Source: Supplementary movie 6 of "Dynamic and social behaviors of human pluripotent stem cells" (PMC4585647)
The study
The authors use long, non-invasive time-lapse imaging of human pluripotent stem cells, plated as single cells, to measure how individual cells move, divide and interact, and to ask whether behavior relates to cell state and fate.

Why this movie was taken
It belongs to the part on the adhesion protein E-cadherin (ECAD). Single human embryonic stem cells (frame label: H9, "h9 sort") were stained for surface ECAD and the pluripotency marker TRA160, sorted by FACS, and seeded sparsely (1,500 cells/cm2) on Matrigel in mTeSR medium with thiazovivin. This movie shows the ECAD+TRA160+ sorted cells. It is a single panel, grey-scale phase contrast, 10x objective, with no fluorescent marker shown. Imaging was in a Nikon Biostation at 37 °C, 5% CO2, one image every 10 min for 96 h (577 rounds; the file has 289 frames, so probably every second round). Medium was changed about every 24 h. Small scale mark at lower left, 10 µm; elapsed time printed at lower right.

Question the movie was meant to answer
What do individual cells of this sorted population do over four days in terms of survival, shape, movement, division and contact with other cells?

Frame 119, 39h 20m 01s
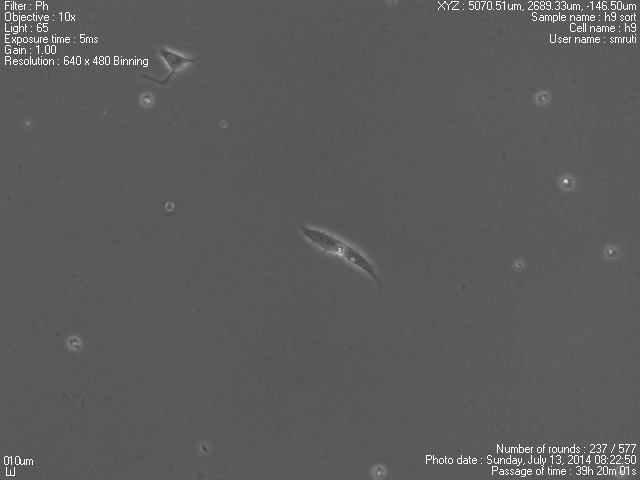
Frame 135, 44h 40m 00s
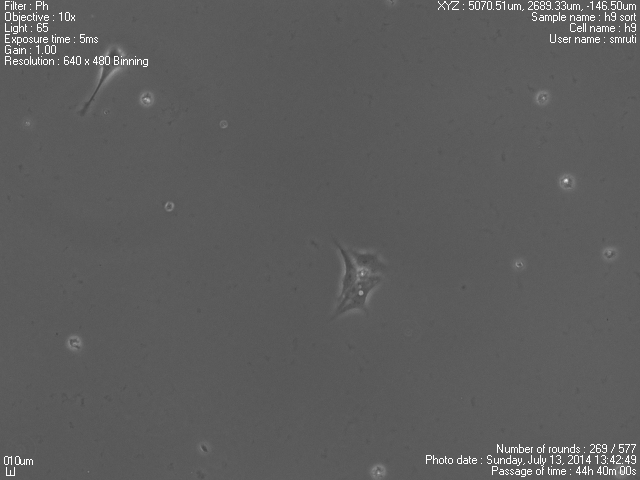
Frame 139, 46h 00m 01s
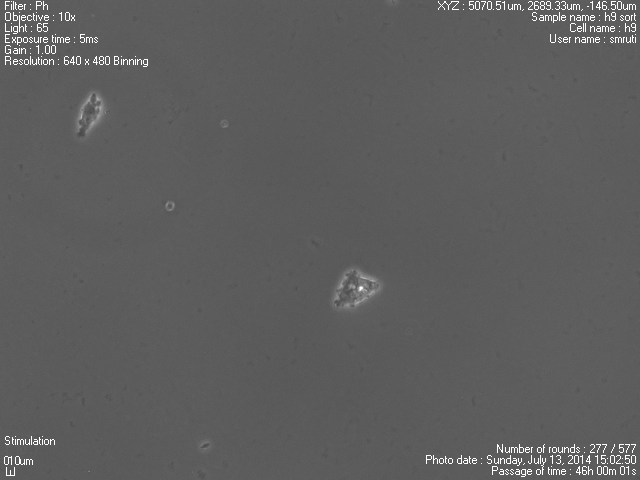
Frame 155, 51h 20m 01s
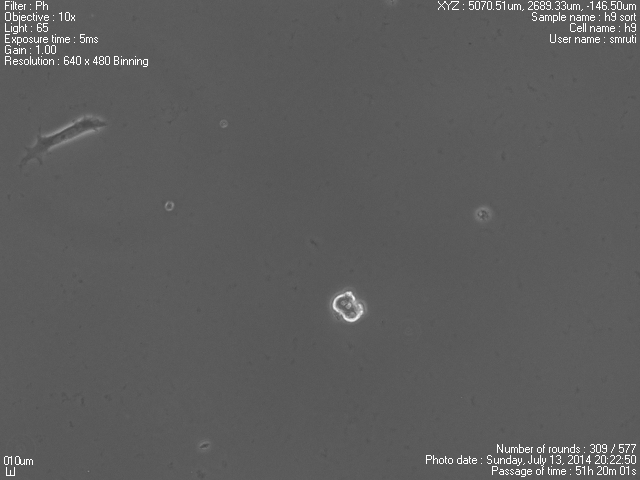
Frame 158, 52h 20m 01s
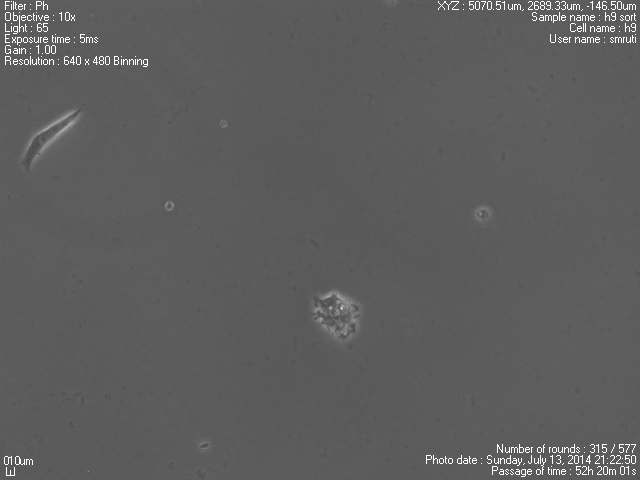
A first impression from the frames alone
Island-wide blebbing contractions recur with about 40-60 minutes between them, and the solitary cell does not share them. Seen: after both the island and the solitary cell contract at 46h, the island becomes ragged again at 47h 40m, 48h 20m and 49h 20m and is smooth in the next frame each time, while the solitary cell stays flat. Inference: the shared disturbance may leave the island in an excitable, pulsatile actomyosin state, with its cells coupled mechanically or through gap junctions so that they act together. The 20-minute spacing of the frames may alias faster cycles, so the period is uncertain.

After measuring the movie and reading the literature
Stem-cell island blebs repeatedly after medium flush
After a medium flush, one small island of human stem cells bubbled at its edge in four separate episodes over about three hours while one lone cell nearby bubbled once and spread again, but no rhythm or cell-to-cell coupling could be shown, and blebbing is well known in these cells.

First, what failed. The proposed 40-60 minute rhythm is not supported: four episodes are no more regular than random ones (62% of draws), and 20-minute frames hide anything faster. Coupling between cells is untested because single cells in the island are not resolved. Separate pulses after a flush appear in 0 of 3 testable companion movies. No contractility or calcium marker exists, so cause is inferred throughout.

What is seen is real. The microscope prints 'Stimulation' on frames 136-140, and between 138 and 139 most loose debris disappears (17 spots to 4): a medium exchange. In that frame both the one island and the one solitary cell bleb. The solitary cell is smooth by frame 140 and enlarges to frame 153. The island, stellate before, stays compact and is ragged at 139-140, 144, 146 and 149: four episodes. Roughness is 0.028-0.048 in them and 0.003-0.015 between; three of four exceed every value before the flush (maximum 0.029), while 149 does not. Area dips accompany them, though the one at 146 is only 2%. Drift and repeated frames do not explain this. The same index cannot judge the solitary cell, whose filopodia raise it as high as 0.049, so its negative rests on area and view.

The reader's window ended early. The island rounds brightly at 154-157, blebs hardest at 158 and spreads by 160, then rounds and blebs again at 194-202, 18 hours after the flush. Mitosis may contribute to these later events. Blebbing is therefore not confined to the hours after the exchange.

Elsewhere the picture is mixed. In Movie 11 one island blebs heavily from the flush for three hours, but continuously and after contracting one frame earlier; later, two islands there bleb at different times. A Movie 3a pair does not bleb. Movie 4a is equivocal.

The simplest account is irregular Rho/ROCK/myosin contraction after medium replacement. Residual thiazovivin being washed out is plausible, since no change to plain medium is stated for sorted cells, and inhibitor removal is known to restore cohesion. But the general protocol and the solitary cell's quick recovery argue against it, and shear or temperature could serve as well.

Fig. 4b samples this island at 41.5 and 49.8 h and skips the episodes; the text does not mention them. The nearest paper opened, PMC6414319, already describes dynamic blebbing of H9 cells on Matrigel. What remains new is recurrence in one attached island, n = 1.

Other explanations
1) Excitable pulsatile state with mechanically or gap-junction-coupled cells (reader), about 10%. For: the rim is involved widely at 140, 146 and 158. Against: regularity test came out against; 0 of 3 other movies show separate pulses; individual cells not resolved; one island, one solitary cell.
2) Mitosis or post-mitotic blebbing, about 15% for 144-149, more likely for 154-158 and 194-202, where bright rounding precedes blebbing and re-spreading. For: a cell of this lineage rounds bright (frame 95), as does the solitary cell at 169-172. Against at 140-149: no bright ring around the island; but cell number cannot be counted, so not excluded.
3) Flow shear, temperature or CO2 shock as trigger, about 30% (overlaps the main explanation). For: island and solitary cell respond together at 139. Against: does not alone explain repeats 100-200 min later or next day.
4) Apoptotic blebbing, under 5%: the island survives and grows to about 9800 px.
5) Focus, stage or coding artefact, under 3%.

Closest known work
Nearest: PMC6414319 (opened, selected passages; abstract): dynamic blebbing of H9 hESC on Matrigel in mTeSR in a BioStation, distinguished from apoptotic blebbing and controllable with myosin II inhibition. Same line, matrix, medium and device family; differs in freshly plated cells rather than an attached island two days later. What is left as new: repeated episodes in one attached island after a flush, n = 1.
PMC4743914 (opened, passages): hESC colonies contract for about 8 h after transfer to the BioStation, attributed to temperature/CO2 change; dying colonies contract again. Same: colony contraction after disturbance; differs: no repeated blebbing in the passages read.
PMC2500174 (opened, passages): Rho-ROCK-myosin sets ES cell cohesion, reversible on inhibitor removal; no bleb episodes in passages read.
PMC4110749 (opened, passages): hESC time-lapse, actomyosin contraction and ROCK inhibitor in survival; no blebbing in passages returned.
PMC9000090 (not opened, abstract): model of pulsatile excitable actomyosin cortex; a lead only.

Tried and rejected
Periodicity: not regular beyond chance (62% of draws); n=4 and the window was chosen after seeing the events, so also weak. Roughness threshold 0.10 was too high: 0 frames passed, so raw values were used. Solitary-cell roughness (up to 0.049) does not separate blebs from filopodia and is not used. Rim high-pass energy mixes halo with blebs; supportive only. The debris detector cannot separate flush from field shift in other movies and is noisy in Movie 4a. Solitary segmentation at 215-218 picked up overlay text. Not run: roughness index on Movie 11 or 3a/4a (judged by eye), cell counting in the island, the original 10-min frames of Movie 6 (not available).

